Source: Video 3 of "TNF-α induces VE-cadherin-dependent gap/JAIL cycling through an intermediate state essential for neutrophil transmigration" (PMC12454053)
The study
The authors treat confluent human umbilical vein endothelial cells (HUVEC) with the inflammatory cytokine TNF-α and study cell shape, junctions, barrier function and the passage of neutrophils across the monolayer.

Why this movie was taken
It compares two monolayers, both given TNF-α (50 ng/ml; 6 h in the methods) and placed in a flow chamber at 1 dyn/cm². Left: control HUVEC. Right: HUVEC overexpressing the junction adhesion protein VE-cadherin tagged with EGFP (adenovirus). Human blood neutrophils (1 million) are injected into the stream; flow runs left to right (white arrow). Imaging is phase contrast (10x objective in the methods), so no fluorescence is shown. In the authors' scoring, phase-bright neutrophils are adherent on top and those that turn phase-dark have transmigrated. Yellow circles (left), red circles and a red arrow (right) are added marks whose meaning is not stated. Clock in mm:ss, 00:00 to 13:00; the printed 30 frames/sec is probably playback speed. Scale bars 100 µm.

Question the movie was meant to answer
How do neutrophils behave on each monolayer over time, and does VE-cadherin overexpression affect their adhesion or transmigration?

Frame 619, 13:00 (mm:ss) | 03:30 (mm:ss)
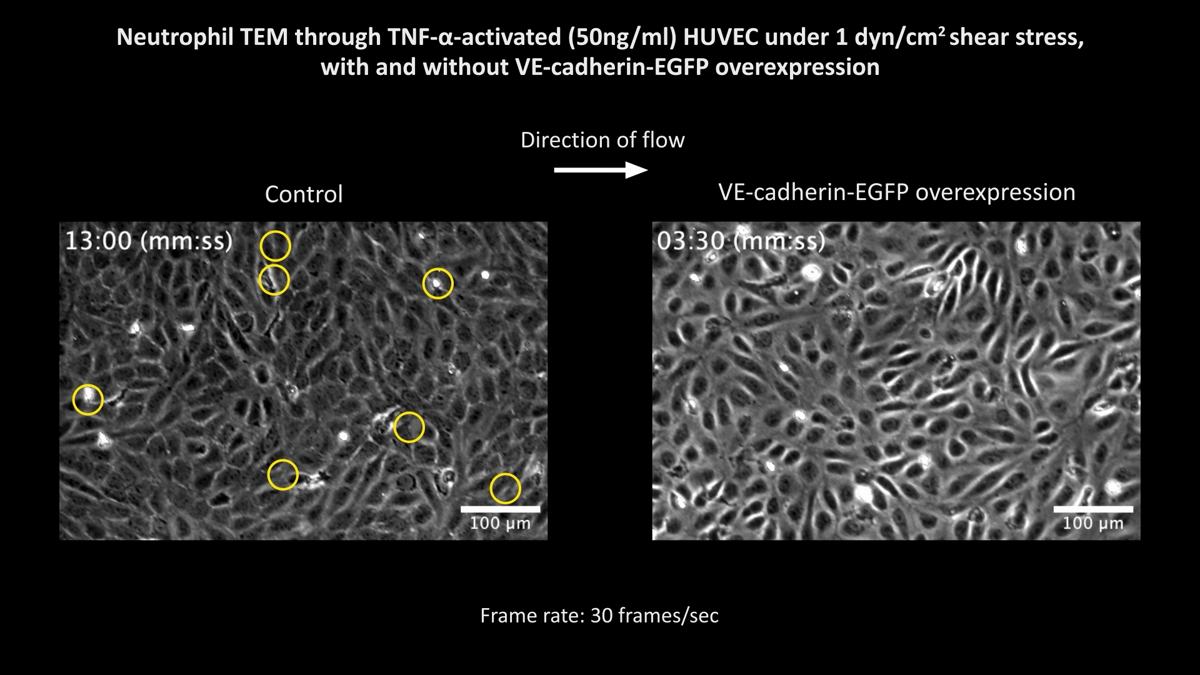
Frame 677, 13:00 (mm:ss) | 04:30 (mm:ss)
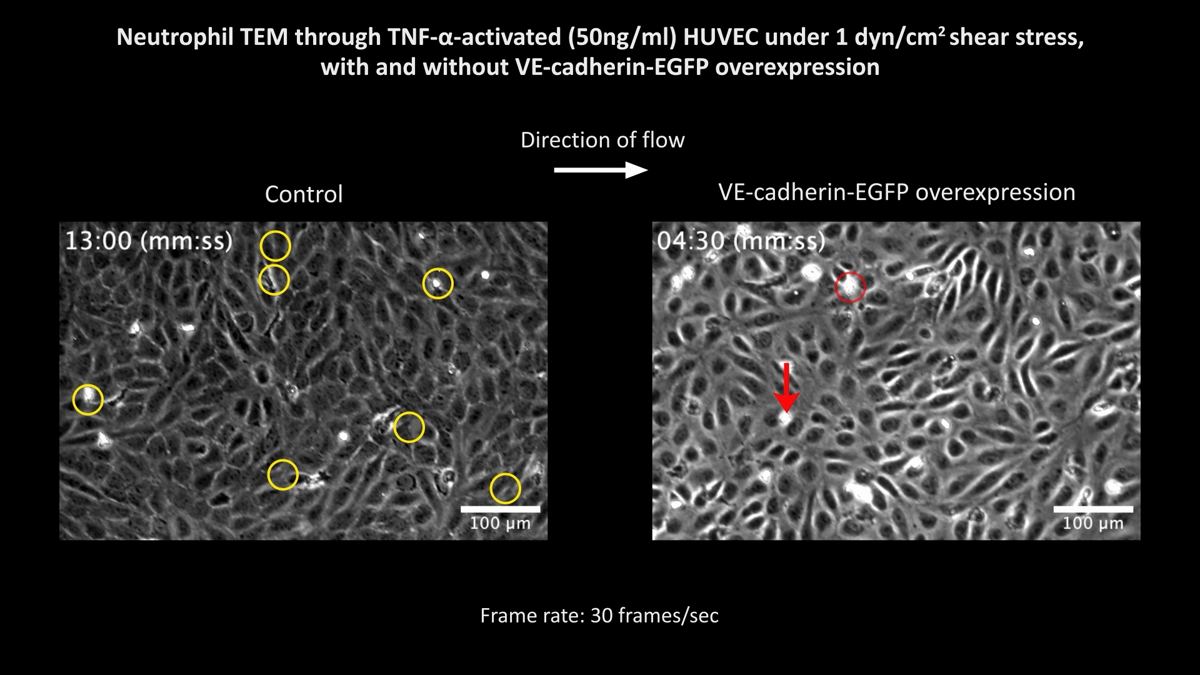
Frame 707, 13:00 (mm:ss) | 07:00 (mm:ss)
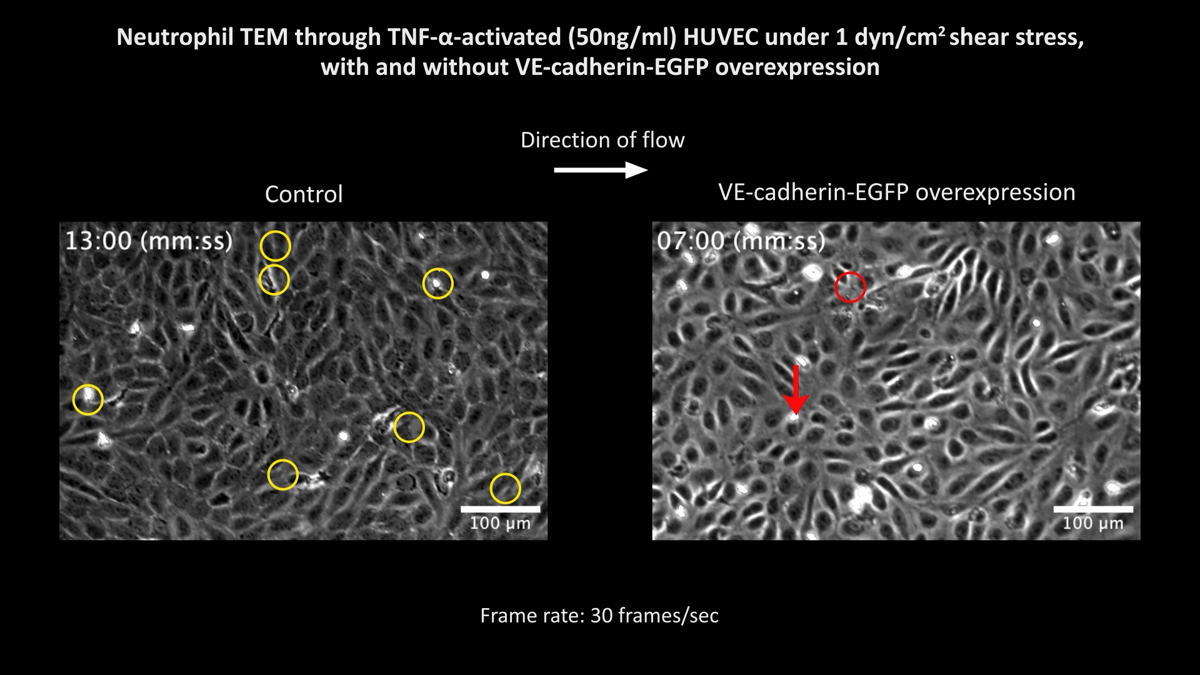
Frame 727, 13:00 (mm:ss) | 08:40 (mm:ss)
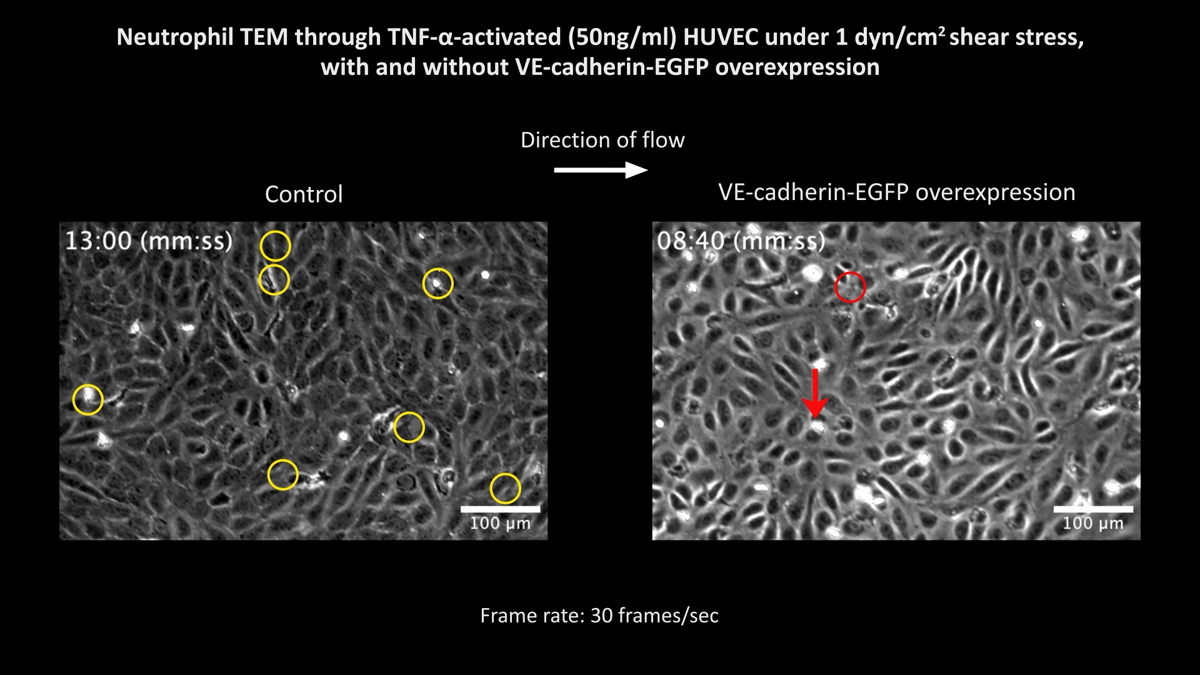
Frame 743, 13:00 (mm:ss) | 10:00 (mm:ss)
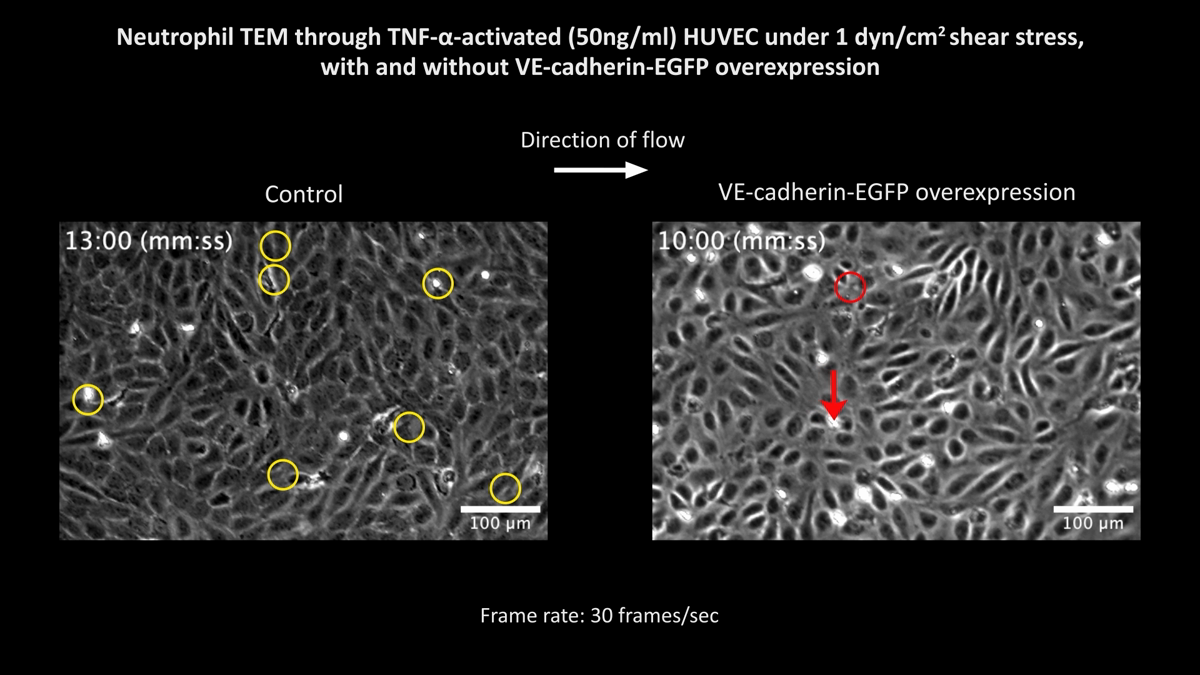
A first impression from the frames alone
The only clear crossing of reinforced endothelium is nearly immediate and on the spot, while cells that search for minutes do not cross. Frames: this neutrophil lands at about 03:50-04:00, broadens in place by 04:30 and is mostly dark by 05:20, about 80 s after landing and without a long crawl. About fourteen others, many captured at 03:10-03:30, crawl or sit phase-bright until 13:00. In the control, the first crossing (by 05:40) and the late upstream crossing (first seen about 08:20, dark by 10:10) also start within about a minute or so of capture, while four others wait 3-5 min. Inference: there may be two routes to exit, landing on an already permissive site or making/finding one over minutes. Extra VE-cadherin might spare the first and remove the second. This goes beyond 'fewer cross'. One event makes it weak.

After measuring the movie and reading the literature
Quick crossing is real but not special
Of two marked white blood cell crossings on the reinforced vessel lining, one began about 80 seconds after landing but the other, probable one came after at least four minutes of contact, and the paper's own counts show crossing cut by about the same factor early and late, so the movie does not show that only fast crossings are spared.

Two tests that would decide this could not be run: fitting waiting times over many cells, and imaging VE-cadherin at the landing site beforehand. The movie gives 4 timed control waits, 1 timed overexpression wait and no fluorescence.

Neutrophils leave the blood by landing on the vessel lining, crawling and slipping through, usually between endothelial cells. The reader proposed that extra VE-cadherin spares immediate exit and removes exit after a search. The event behind that idea is real. The circled cell appears at 03:50, turns dark in phase at 05:10, about 80 s later, and slides away. A cell that stays on top does not darken by the same measure. Five of eight tracks starting at 03:00-03:40 stay bright to the end, though one may join two cells and one reaches the edge.

The contrast does not hold. One of the two marked crossings was fast; the other probably followed at least four minutes of contact. That neutrophil crawls upstream from the right edge to a bright rounded body, and a refractile body emerges beyond it at 12:40-13:00. Bright signal at the exit spot rises from nothing, but the dark signal is no higher than before the cell came, so I give this crossing about 80%. Among seven circled control cells, four could be timed: 80-90, 190-210, 250 and 270 s, without a visible split.

One test could be run on the paper's counts. Read off Figure 5b, transmigration on overexpressing cells is about 4, 8 and 11% at 3, 6 and 9 min against 20, 36 and 49% in control; the ratio stays near 0.22, and 42% against 41% of the nine-minute total is reached by three minutes. Selective loss of slow exits should have front-loaded the first curve. These are averages timed from injection and may hide single-cell differences.

In Video 4, the single crossing on an overexpressing layer was not immediate. A narrow cleft in the VE-cadherin line precedes the neutrophils, but it is clearly wider only with neutrophils nearby, so they may have helped open it. The authors state that cells probe, mostly fail, and occasionally cross at small gaps with little VE-cadherin. Half of neutrophils crossing immediately at a junction and half after moving along it is published (PMC8437435), as are crawls to hotspots (PMC10503216).

My reading, about 75%: one search for permissive sites, made scarcer by VE-cadherin. Timings and positions are seen; landing on a gap, and any cause, are untested. Little is new.

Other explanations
1) Two exit routes, VE-cadherin removing only the slow one. For: 1 crossing at 80 s; 5 of 8 early tracks on top for about 10 min. Against: the probable second crossing after >=240 s, Fig. 5b proportions, the slow crossing in Video 4 (1 of 1). About 7%.
2) One waiting-time distribution lowered or stretched by VE-cadherin, the 80-s event being its early tail. For: proportional Fig. 5b bars. Not separable from the best explanation with these data, and counted within its 75%.
3) Local damage or patches of low expression. For: the second crossing is at a bright rounded body, the first beside granular cells; EGFP brightness is uneven in Fig. S4. Against: nothing decisive, no fluorescence here. About 15%.
4) Optical artefact. First event: against it, persistent dark phase and sliding away, no drift, no darkening of the cell on top; under 3%. Second event: about 20%, since the dark count does not exceed its earlier baseline.

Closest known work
Nearest: PMC12454053 (source, opened): same experiment; failed probing and rare crossings at gaps are stated; per-cell waits not found. Next, PMC8437435 (eLife 2021, passages opened): TNF-treated endothelium under flow; most neutrophils cross at the first junction they meet, half immediately on arrival and half after moving along it for at least 20 s. Same contrast of immediate and delayed exit; no VE-cadherin overexpression in that experiment. PMC10503216 (2023, passages opened): reduced crawling at hotspots, longer crawls elsewhere, half of distinct crawlers against flow before exit; manipulates ICAM-1/2. PMC12091226 (2025, passages opened): crawling on cell borders as efficient search; static. PMC12053001 (passages opened): junction dynamics and gaps affect exit rate; manipulates EPLIN. PMC11196655 (abstract only): a VE-cadherin-alpha-catenin fusion blocks extravasation in several tissues but not into the peritoneum. Left as new: only the timing of one fast and one probable slow crossing, which settles nothing by itself.

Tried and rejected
Drift or jumps: at most 0.2 px. Freeze frames at 03:40 (file frames 621-667) left out of timing. Focus or halo: no darkening in the cell kept on top. Dark-pixel count as proof of the second crossing: failed, not above its pre-arrival level; only the emerging bright body is above baseline. 'Gap before the neutrophil' in Video 4: only partly upheld, a narrow cleft precedes, the wider gap does not clearly. Automatic tracks break or jump in crowds and under the arrow and circles, so crossings were timed by eye on 10-s montages. A gap at the first landing site before contact: none visible, but phase contrast cannot decide. One- or two-population fit: not made, too few waits.

